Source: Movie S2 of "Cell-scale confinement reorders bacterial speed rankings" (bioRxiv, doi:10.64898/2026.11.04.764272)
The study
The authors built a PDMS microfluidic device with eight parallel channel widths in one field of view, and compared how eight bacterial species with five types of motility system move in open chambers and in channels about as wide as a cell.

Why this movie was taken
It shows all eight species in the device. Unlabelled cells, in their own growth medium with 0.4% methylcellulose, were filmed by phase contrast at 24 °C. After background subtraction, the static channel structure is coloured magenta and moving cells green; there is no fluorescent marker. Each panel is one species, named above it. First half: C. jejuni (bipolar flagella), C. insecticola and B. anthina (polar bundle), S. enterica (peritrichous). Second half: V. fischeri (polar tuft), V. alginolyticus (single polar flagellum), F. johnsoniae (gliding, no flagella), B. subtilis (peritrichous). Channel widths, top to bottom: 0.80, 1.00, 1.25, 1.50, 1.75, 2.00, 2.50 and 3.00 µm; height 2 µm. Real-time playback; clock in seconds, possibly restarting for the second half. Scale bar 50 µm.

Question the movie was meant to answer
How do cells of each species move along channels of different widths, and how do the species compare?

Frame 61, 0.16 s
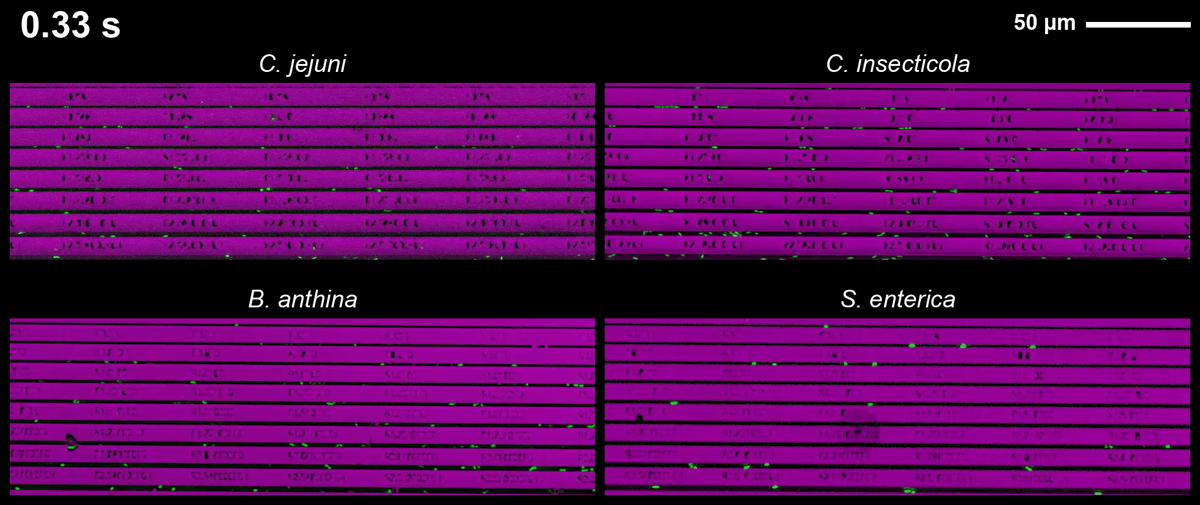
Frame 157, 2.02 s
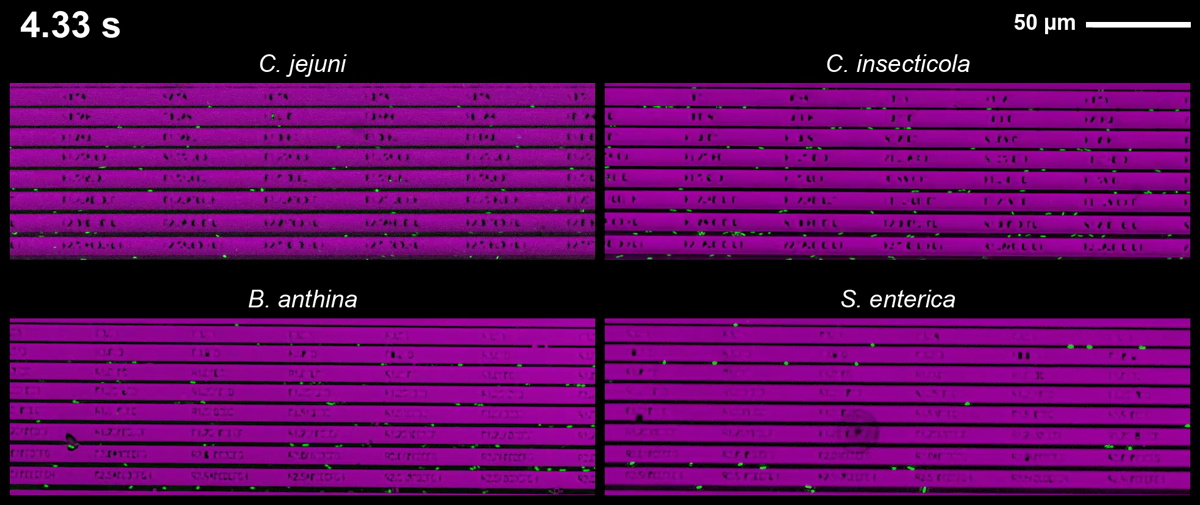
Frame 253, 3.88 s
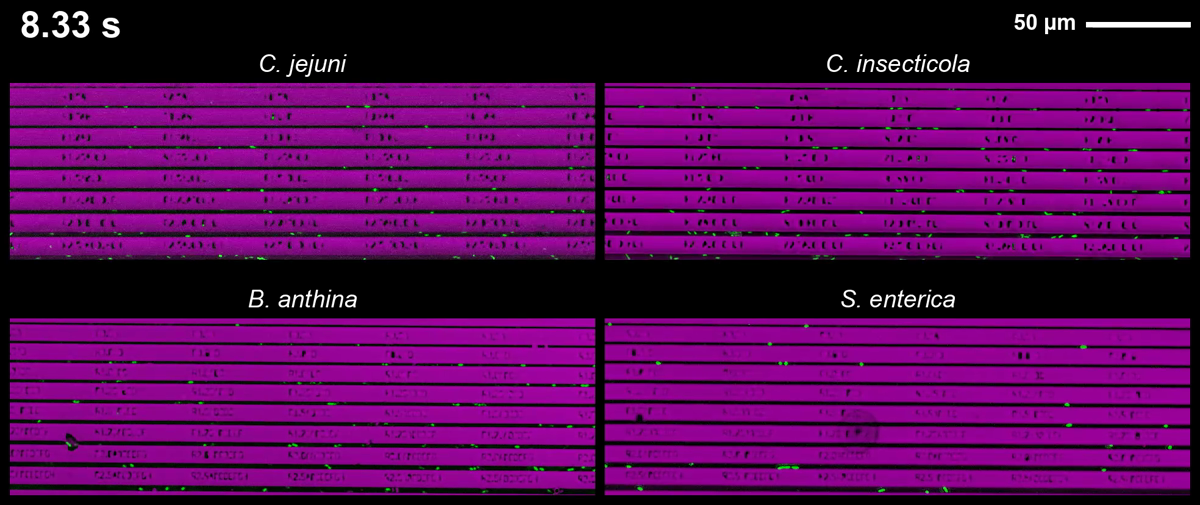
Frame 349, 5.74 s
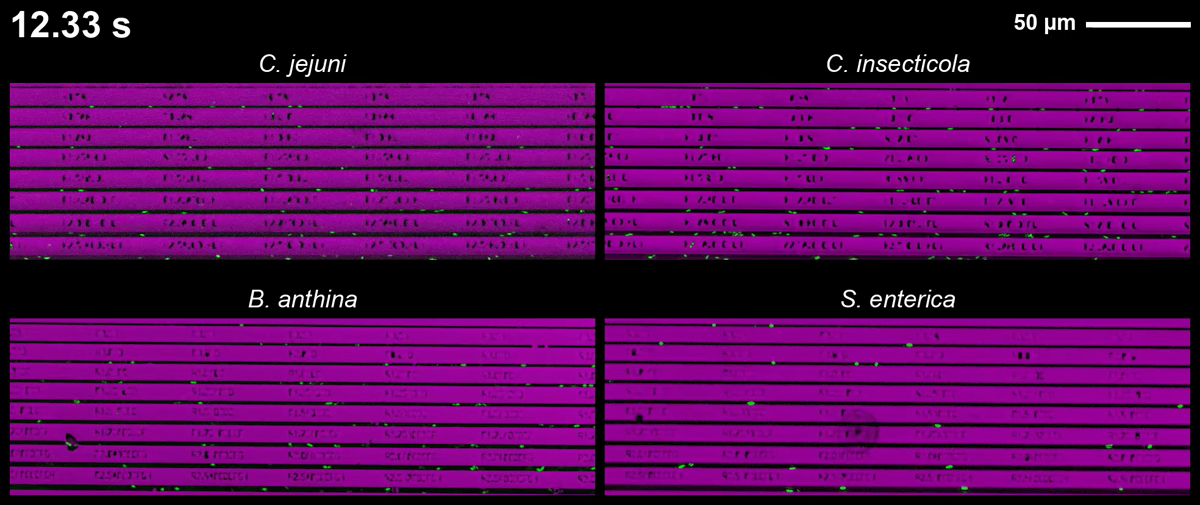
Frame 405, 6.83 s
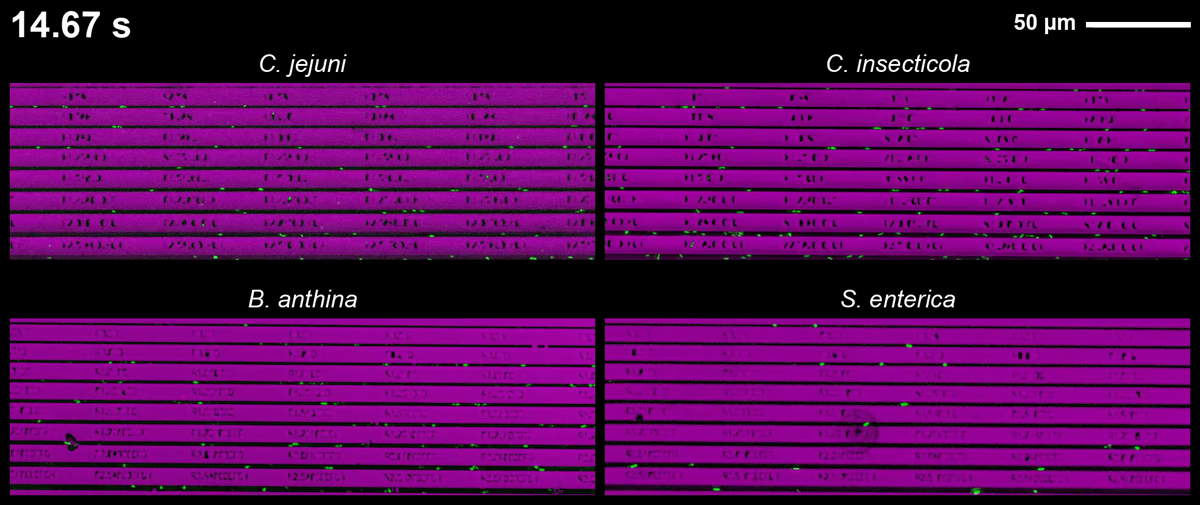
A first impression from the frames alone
Contact with another cell may trigger reversal in two peritrichous species. An S. enterica cell turns back within about 0.4 s of meeting an oncoming neighbour. A B. subtilis cell reaches a stuck body, pauses about 0.5 s and swims out at similar speed, and oncoming B. subtilis cells in the 1.00 µm channel turn back. Mechanical stalling may destabilise the bundle and let it reform at the free end. Jammed cheY-mutant E. coli still reverse (PMC7326100), so chemotactic switching may not be needed. Few events are seen, so chance timing remains possible.

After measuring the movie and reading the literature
Bumping a neighbour does not raise bacterial reversals
In narrow channels, Salmonella and Bacillus cells do sometimes back out after touching another cell, but a reversal followed within a second in only 20 of 132 contacts, about what cells do when swimming alone.

What could not be tested comes first: no smooth-swimming mutants, no visible flagella, and one clip per species. The question of full blockage by an immobile body stays open, because my detector of stops missed two stops I can see.

The first reader's events are in the movie; the idea that contact causes them is not supported. I turned every channel of the S. enterica and B. subtilis panels into a position-against-time picture. In the 0.80 µm channel an S. enterica cell meets an oncoming neighbour and turns 0.4 s later, apparently after sliding past it. A B. subtilis cell runs up to a stuck body, waits about 0.6 s and backs out, 35 µm/s in and 27 µm/s out. In the 1.00 µm channel B. subtilis cells back away from a pile-up, a slower cell and a jam.

The reader's main test, contact against free swimming, can be run. S. enterica reversed 0.121 times per second in contact and 0.138 free; B. subtilis 0.175 and 0.190. Sliding the contact times along each track predicts 7.5 and 9.7 reversals by chance; 7 and 11 were seen. Pooled, the ratio is 0.92 (95% interval 0.51-1.58), with 93% power for a doubling. By type, a reversal followed within 1 s in 12 of 80 head-on exposures, 6 of 38 same-direction ones and 2 of 14 with a slow or still partner: 20 of 132, close to the free rate.

Some numbers lean the other way without being clear. A longer window gives 1.13 for B. subtilis, and the hand-read 1.00 µm channel gives 0.78, or 1.24 without the jam, with wide intervals. Stops near a contact ended in reversal in 3 of 5 cases against 7 of 18 alone. An S. enterica cell stopped twice at one bright spot and backed off both times. Against these, packed long B. subtilis cells stayed put for over five seconds.

The preprint plots reversal rates for four other species, does not analyse contacts and removed overlapping tracks; its remaining channel figures for these species show speed and cell width. The mechanism is in print: Salmonella in one-micrometre passages re-forms its bundle at the other pole, and jammed E. coli, smooth swimmers included, back out in about half a second. That the channel height lets cells pass is my inference.

Verdict: real events, no contact effect detected in these two clips, mechanism already known.

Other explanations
1. Any contact triggers reversal: pooled rise above 1.6-fold lies outside the 95% interval; about 5%. A smaller rise is not excluded.
2. Only full blockage by an immobile body triggers reversal. For: stuck-body event, jam event, two stops at one bright spot, dwells 0.6-1.9 s against a free interval of about 5-7 s. Against: picked after seeing the data; cells that never back out become background; packed long cells at B. subtilis x about 746 show no thick cell leaving from frame 681 to 815 (5.6 s); only 2 of 14 exposures to a slow or still partner led to reversal within 1 s. The stop test (3/5 near contact, 7/18 alone) is too small and its detector missed the visible stuck-body and jam stops, so it decides nothing. About 30%.
3. Geometry only: a blocked cell can only leave backwards, so an ordinary reversal looks caused. About 60% for the blocked cases.
4. Bounces misread as passes or the reverse: possible where cells are alike, excluded where lengths differ.
5. Display or subtraction artefact: rejected for the events; stuck bodies do fade in and out of green, so some obstacles are invisible and some 'free' stops may be blocked.

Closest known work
PMC12820085 (opened), nearest: Salmonella in one-micrometre passages; the body keeps its orientation while the rear bundle comes apart and re-forms at the opposite pole; intervals between direction changes are a single exponential. Differs: contact not found as a variable in the passages read. Left as new here: only a contact-versus-free count, which is null.
PMC7326100 (opened): jammed E. coli, including smooth-swimming cheY mutants, stop and back out in about 0.5 s as filaments roll to the other end. Same proposed route. Differs: swarm; in bulk liquid reversal without body rotation was not seen.
Cisneros et al. 2006, 'Reversal of bacterial locomotion at an obstacle' (title only, in the PMC7326100 references; not opened): from memory B. subtilis reverses at an obstacle without turning at equal speed; a lead, not tested.
PMC8092623 (opened): U-turn fractions in channels for five species, neither of these. PMC7214458 (opened): non-tumbling E. coli in narrow tunnels, lone swimmers kept.

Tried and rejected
Automated B. subtilis narrow subset (2 in 28.6 s versus 13 in 68.9 s): misplaced reversals in the crowded 1.00 µm channel, replaced by a hand reading. Stop detector: misses known stops, so not used as evidence. The S. enterica turn at frame 359 in the top line as the reader's event: rejected, that line is narrower and the oncoming cell was about 17 px (8 µm) away. My earlier wording that most head-on meetings end in passing: withdrawn, passes were not counted separately. One code call failed on syntax. Two false reversals were removed and four added by hand, one pair being a re-assignment. B. subtilis obstacle searches found nothing relevant. Other species not tracked.

